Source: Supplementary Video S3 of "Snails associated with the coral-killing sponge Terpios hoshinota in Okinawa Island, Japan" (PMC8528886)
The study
The authors collected sponge-covered branching coral around Okinawa Island, Japan, examined it in a marine laboratory for snails, egg capsules and larvae, and used shell morphology, histology and COI DNA barcoding to identify them.

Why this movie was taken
It records the behaviour of live veliger larvae (the shelled, swimming larval stage of snails) after they left their egg capsules in the sponge tissue. The larvae are wild and untreated; no stain or fluorescent marker is described. Single view. The small pale dots are taken to be the larvae, with shells about 0.14 mm long. The related still figure shows larvae in a Petri dish with one side brighter; the container and light position in this movie are not stated, and the streaks and bands in the view are not identified. The published caption gives only the video number; the match rests on the file order and the text. Frame interval, duration and scale bar are not given.

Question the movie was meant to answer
How do the larvae behave in the water after hatching, and does light have any bearing on how they move?

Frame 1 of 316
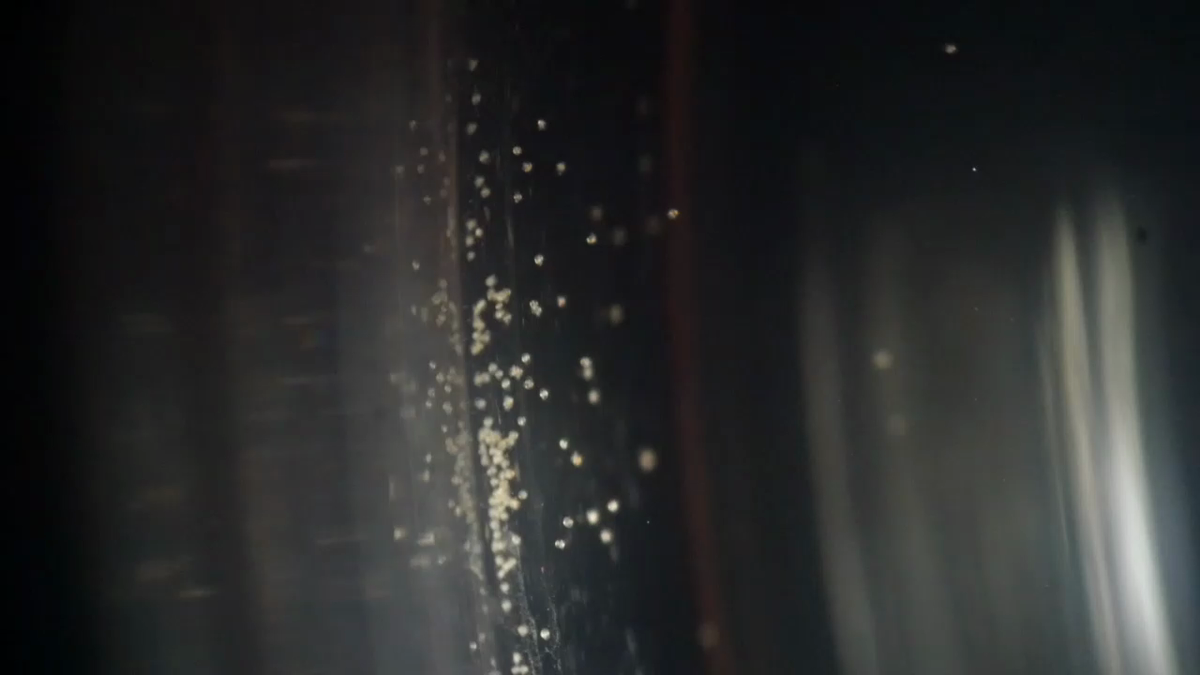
These are newly hatched snail veligers, each a larva housed in a shell about 0.14 mm long that swims with a velum, a ciliated lobe pushed out through the shell opening. In gastropod veligers generally, long velar cilia beat in metachronal waves that lift the dense body and drive food toward the mouth; when the velum is pulled in, the larva sinks. Statocysts sense gravity, and eyespots, where present, let a larva steer by light. Hatchlings of some other snails swim toward light (cowries, PMC10090884), which would carry them away from the adult habitat, here the sponge, and into the plankton. The movie asks whether these larvae do so.

At the start, the larvae are strongly uneven in distribution: about 55 can be told apart in a narrow band, in places touching, while a couple of dozen are scattered through the water beside it and very few lie farther off. The band follows a long boundary, probably the container wall or water edge, and the fainter dots across it may be reflections, so they should not be counted as a second group. Crowding this tight fits attraction to light, but swimmers blocked by a surface, upward swimming or water flow could also produce it. One frame shows neither swimming nor light direction, and the velum is not resolved at this scale.

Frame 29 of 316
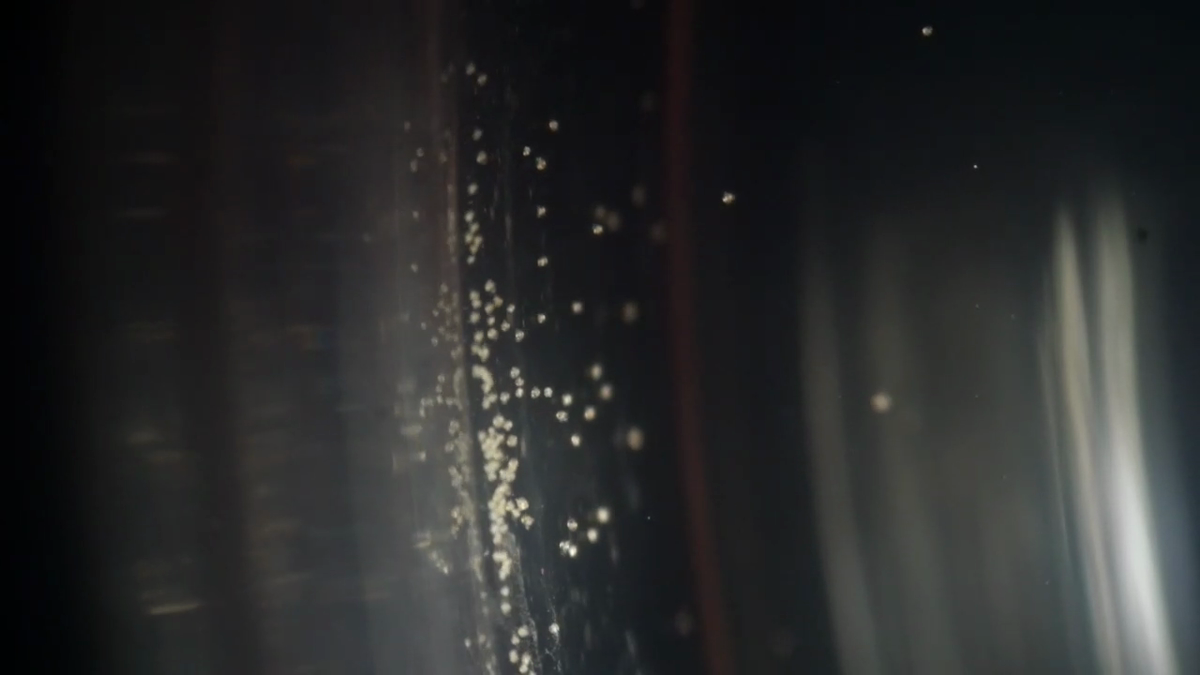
The larvae are swimming under their own power, while the crowd at the boundary holds its place. Neighbours take different paths at the same time: one beyond the band follows a wide curve farther from it, while another, well away from the crowd, heads partway back toward it and then nearly stops. Marks on the boundary stay put and a few loose specks shift together by less than a third of a shell width, so camera motion or a single current cannot explain these differences. The velum's cilia probably drive the movement. In a slipper-snail larva, speed follows how far the velum is spread rather than how fast its cilia beat (PMC3867405), so changes in velum spread or tilt may also set the curves here.

Within the band, one tight cluster loosens and a short row of larvae extends into the water, but the densest patch persists. Members can therefore shift and are not all stuck, though there is no clear net gathering or dispersal. As that row forms, a faint row appears across the boundary as its mirror image, strengthening the reflection reading. Sustained crowding still fits attraction to light, but a surface that detains swimmers would look similar.

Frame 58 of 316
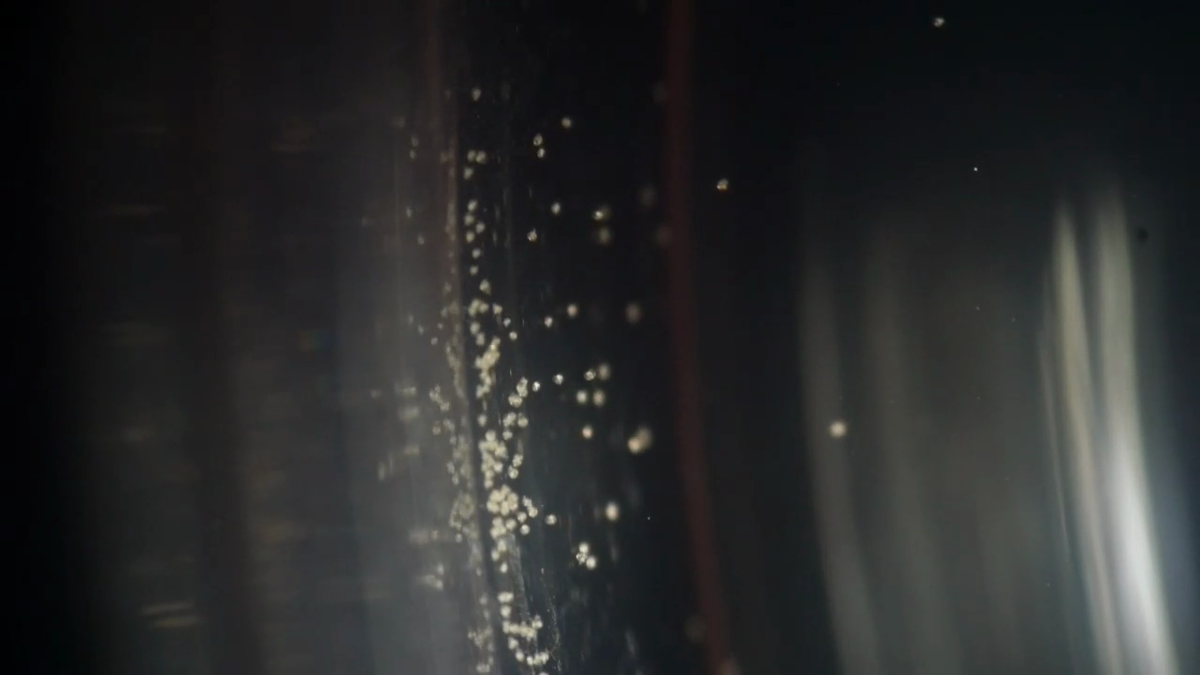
The larvae keep exchanging positions at the edge of the crowd while the aggregation itself holds, so it is an active gathering rather than a fixed mass. The row that had extended into the water breaks up: its inner members end beside the band, while the outer ones mingle with larvae farther out. One outer larva swims steadily away from the crowd until it overlaps a blurrier larva; the difference in focus suggests they are at different depths, so this need not be contact.

Well away from the band, an isolated larva approaches it, then slows almost to a halt, whereas another moves slightly farther off. Such independent starts, turns and pauses probably reflect each larva changing how it spreads or tilts its velum, though the velum remains unresolved. The dense patch regroups into smaller clumps without dispersing. Larvae leaving the edge argue against complete trapping, but their mixed headings show no shared direction, and light is not yet separated from a wall effect.

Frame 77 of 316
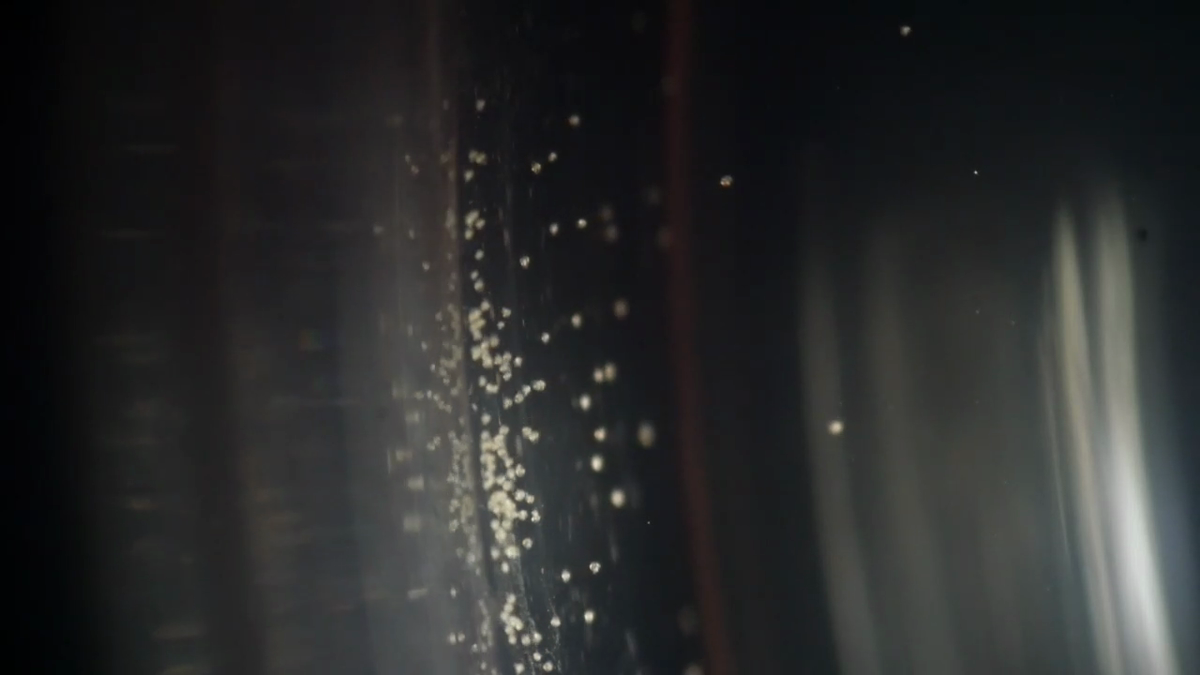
Several fringe larvae now swim back toward the crowd, so the gathering appears to be sustained by larvae returning as well as staying. One larva beyond the band crosses the gap and reaches its edge, and the larva that had overlapped a blurrier neighbour heads back the same way. That neighbour stays behind, which supports depth overlap rather than contact. The most distant larva also turns inward, slowly at first and then faster. These returns are the quickest moves of the interval, but almost as many larvae creep outward at the same time.

The lone larva far from the band instead traces a small loop, little more than a shell width across, and ends almost where it began. Its apparent pause is therefore active circling. Veligers may swim in helices, and a helix seen nearly end-on would look like this, probably driven by velar cilia.

A tight trio splits apart, one member heading toward the band. These returns fit a shared directional cue, possibly light, better than passive trapping alone, but they are few, some larvae barely move, and the light's direction remains unknown.

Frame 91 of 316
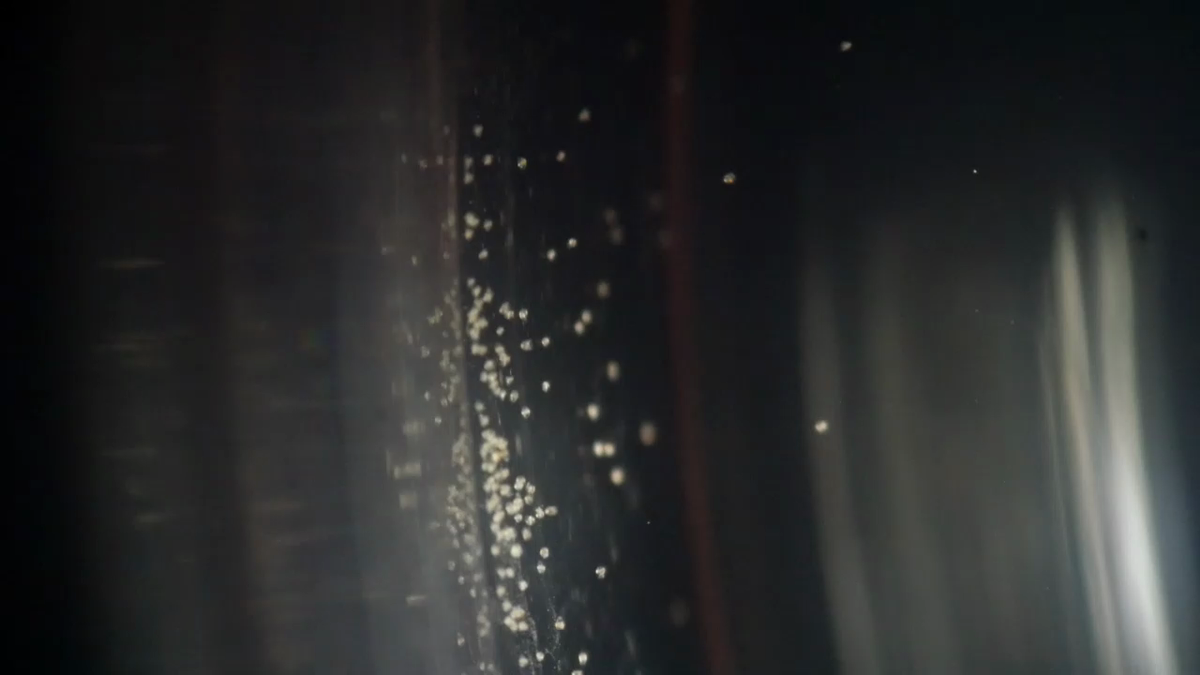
The crowd keeps its place along the boundary while larvae redistribute within it, as expected if its members stay active. A separate clump closes up with the densest patch, which then bulges into the water; another tight patch loosens into smaller groups. Recruitment and loosening roughly balance.

The most distant larva keeps swimming inward and speeds up, so its turn was sustained rather than a brief wobble. Another isolated larva moves a little inward, then stalls, and a third barely shifts. At the fringe, two close neighbours separate, one toward the band and one away, so a current carrying everything inward is unlikely. How each larva holds its velum probably differs between individuals.

The long inward run supports a directional cue acting well beyond the wall, though one larva could simply be swimming straight. It also heads away from the bright streaks on the far side; if those marked the light source, this larva would not be approaching it, but they may only be reflections.

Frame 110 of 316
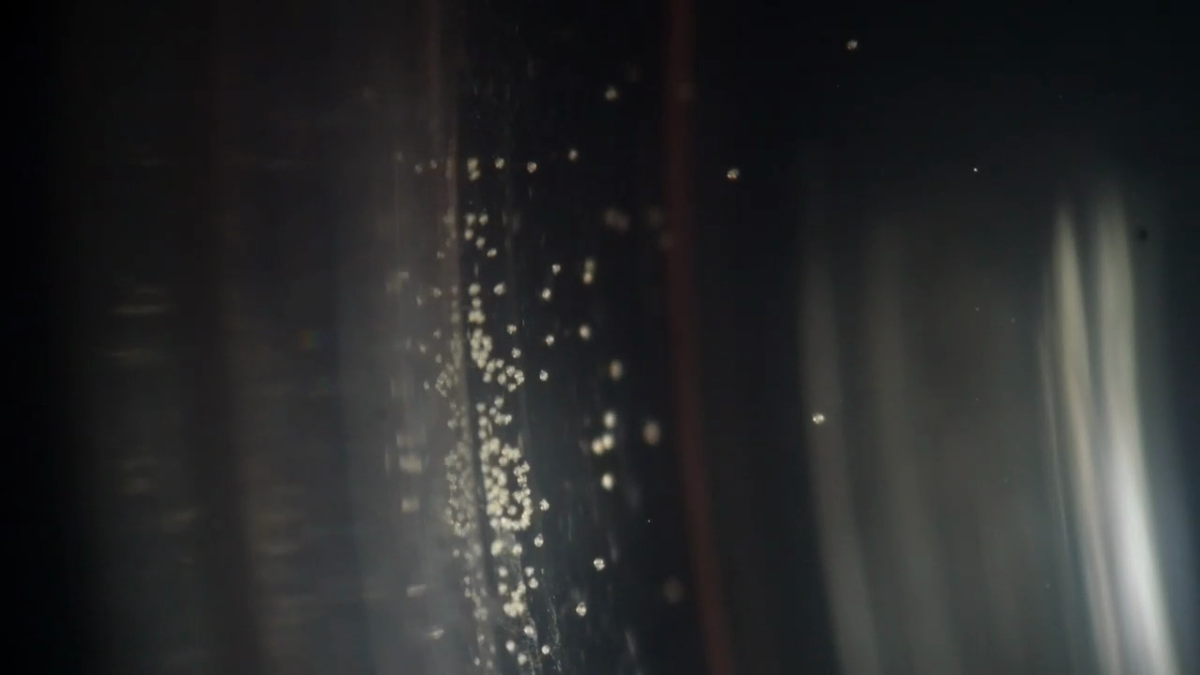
The larvae at the crowd's edge now show how the gathering can renew itself: one swims out from the bulge, arcs along the boundary, turns and rejoins the band. That smooth loop implies active steering, probably through changes in velum spread or body angle, and it fits attraction better than simple blockage by a wall. Helical swimming could also bring it back without any cue.

The dense patch rearranges until several larvae form a ring around a single larva at its centre. Jostling or mutually stirred water might produce this, but individual paths inside it cannot be followed well enough to show circulation.

Attraction is not uniform. A larva near the thin end of the band moves steadily away, and several blurrier larvae edge outward. The isolated larvae far from the crowd barely shift, so the earlier inward run did not last, weakening the case for a long-range cue. Whether light guides the returning larva remains open.

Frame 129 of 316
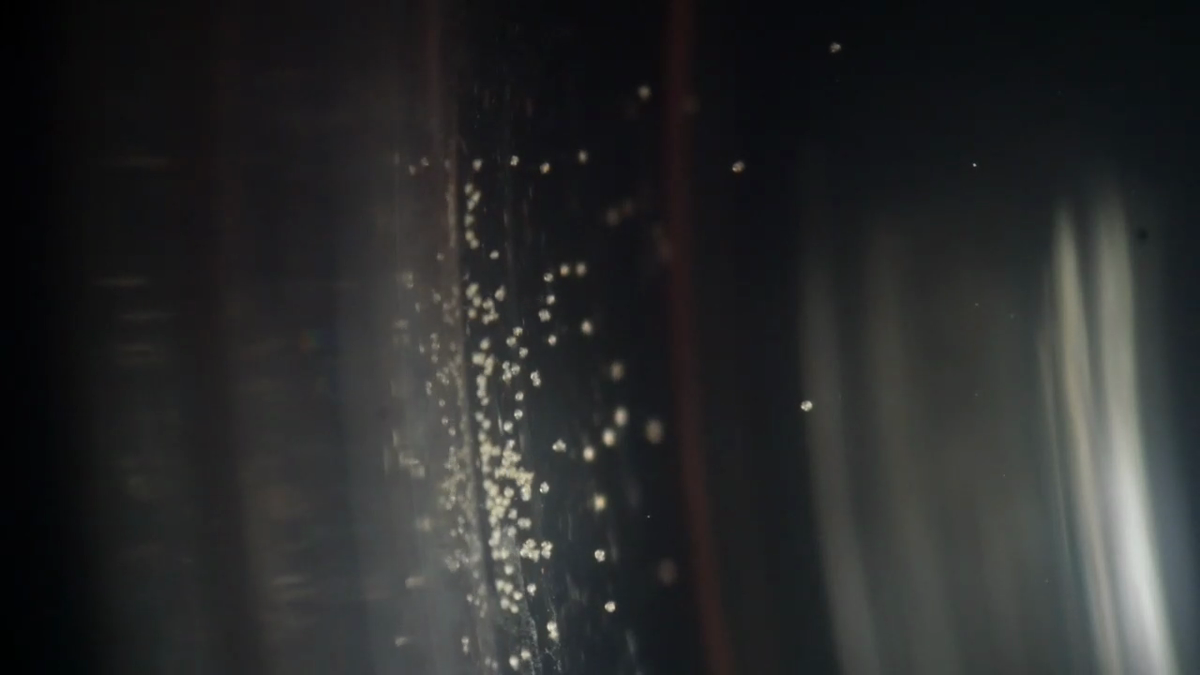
The crowd loosens without leaving the boundary, so it behaves as a population of active swimmers rather than a stable clump. The ring breaks up early, with no sustained circulation visible, so it was probably a chance arrangement. The dense patch and the clump beside it then open into smaller groups spread along the band, while a new tight group forms farther along. Independent velar swimming would produce this mixing, though larvae may also push or stir one another.

Traffic still runs both ways. One larva leaves the bulge and swims steadily outward, and another beyond the band's thin end continues away. A blurrier pair moves inward, then stalls. Of the far larvae, one swims inward, turns and drifts partly back, while another barely moves before heading inward late.

Such reversals suit looping or helical swimming with at most a weak bias toward the crowd. With no visible change in lighting, they cannot show whether light supplies that bias.

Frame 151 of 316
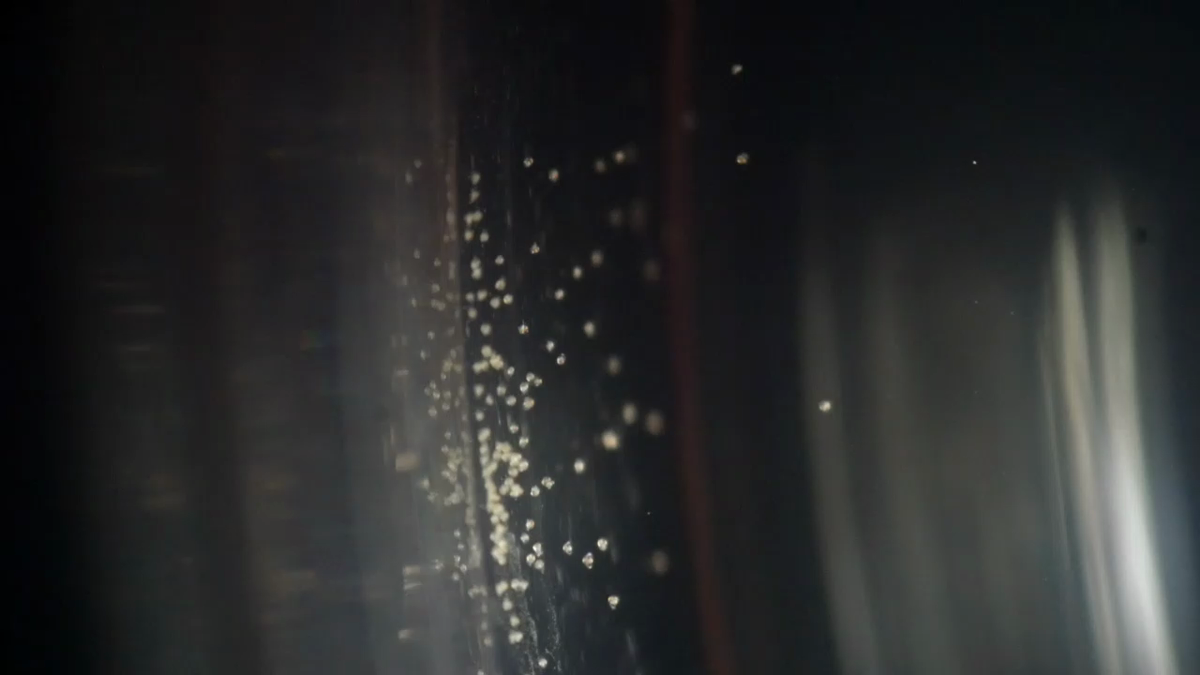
The larvae keep trading places between crowd and water, each apparently steering its own course. The tight group at the band's edge comes apart outward: two members swim into the water toward a larva that hardly moves, leaving a loose trio. Another appears to leave the edge, turn in a smooth arc and return, a second loop like the earlier one. Either helical swimming or a correction toward a cue could produce it.

Beyond the edge, two neighbouring larvae travel in opposite directions along the boundary, so neither passive sinking nor one shared current explains both. One ends overlapping a neighbour, perhaps only in projection.

The dense patch draws in its bulge and stretches into a column against the boundary, suggesting that the surface helps shape the crowd. Far from it, one larva swims steadily inward, gaining speed, a second moves steadily outward and a third barely shifts. Any attraction, to light or otherwise, therefore acts unevenly between individuals or over time.

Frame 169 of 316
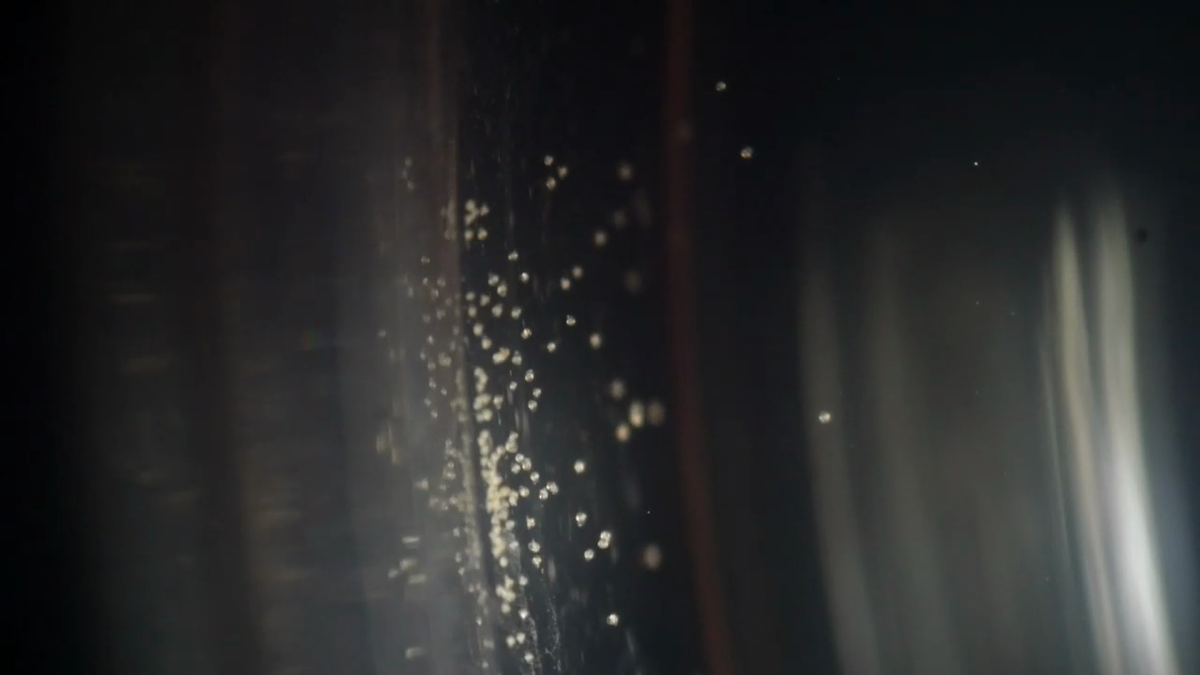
The larvae keep the crowd in place while small groups form and break up around it. Near the band's thin end, one larva swims outward while another appears to cross the water inward, and they end in a tight trio with a neighbour. The larvae just behind them along the boundary draw together too, shifting toward the dense column. A clump midway along the band gathers, then loosens again. Chance meetings of independent swimmers would produce such brief groups; nothing here requires attraction between larvae.

The trio left beyond the edge last time tightens, two members closing until they overlap and the third following outward. Another larva leaves a small group at the column's edge and speeds up as it swims into the water, so the crowd is not holding all its members. Farther out, one bright blurred blob separates into two larvae, confirming that projection can hide individuals.

Of the distant larvae, one continues inward, one creeps outward, and one drifts slowly along the boundary's direction. Any attraction remains weak or uneven, and light is still untested.

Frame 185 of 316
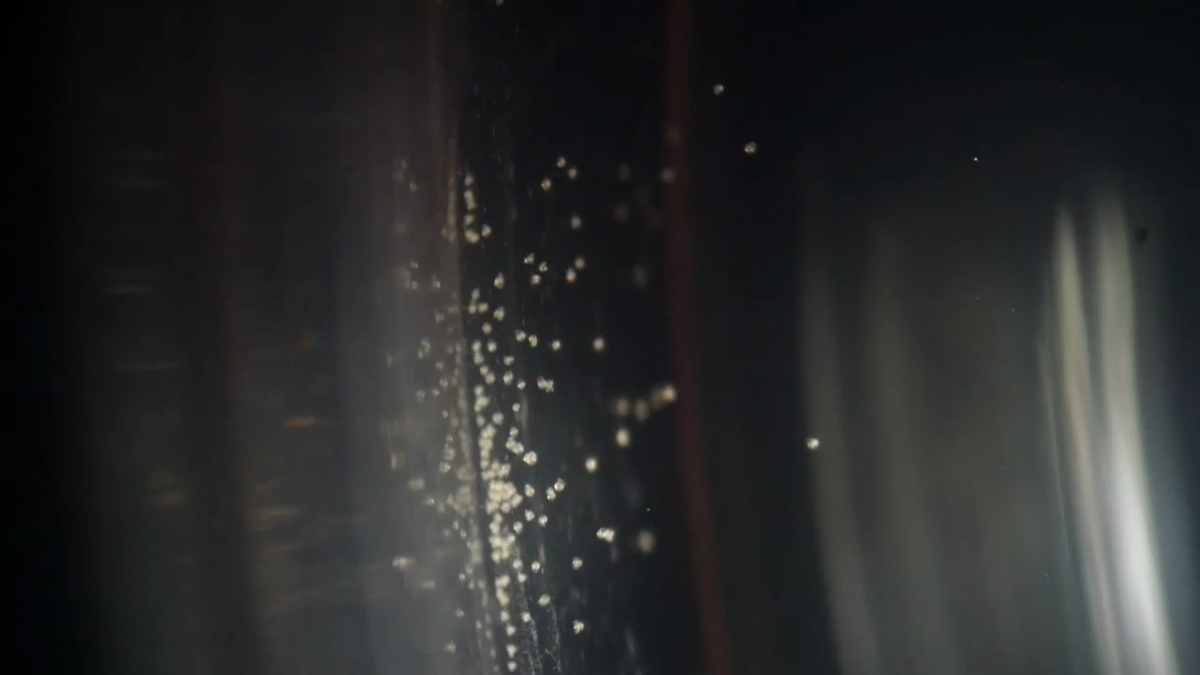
The larvae still steer independently, though several returns now offset departures and the crowd persists. One sharper larva beyond the column sets off toward the band, slowly at first and then faster. Another that left the column's edge passes close to a neighbour, after which one of the two curves back inward; their identities blur at the crossing. Nearer the thin end, a third larva also heads inward.

Others swim away. A bright, blurred larva crosses a dimmer one without either stopping and continues outward, so they probably passed at different depths. The trio near the thin end opens up, and a compact group beside it stretches into a line along the boundary, as expected if the surface constrains swimmers.

Of the far larvae, the one drifting parallel to the boundary bends inward, while the other two nearly stall. A weak or intermittent cue could cause that turn, but so could helical swimming; with no visible lighting change, light remains untested.

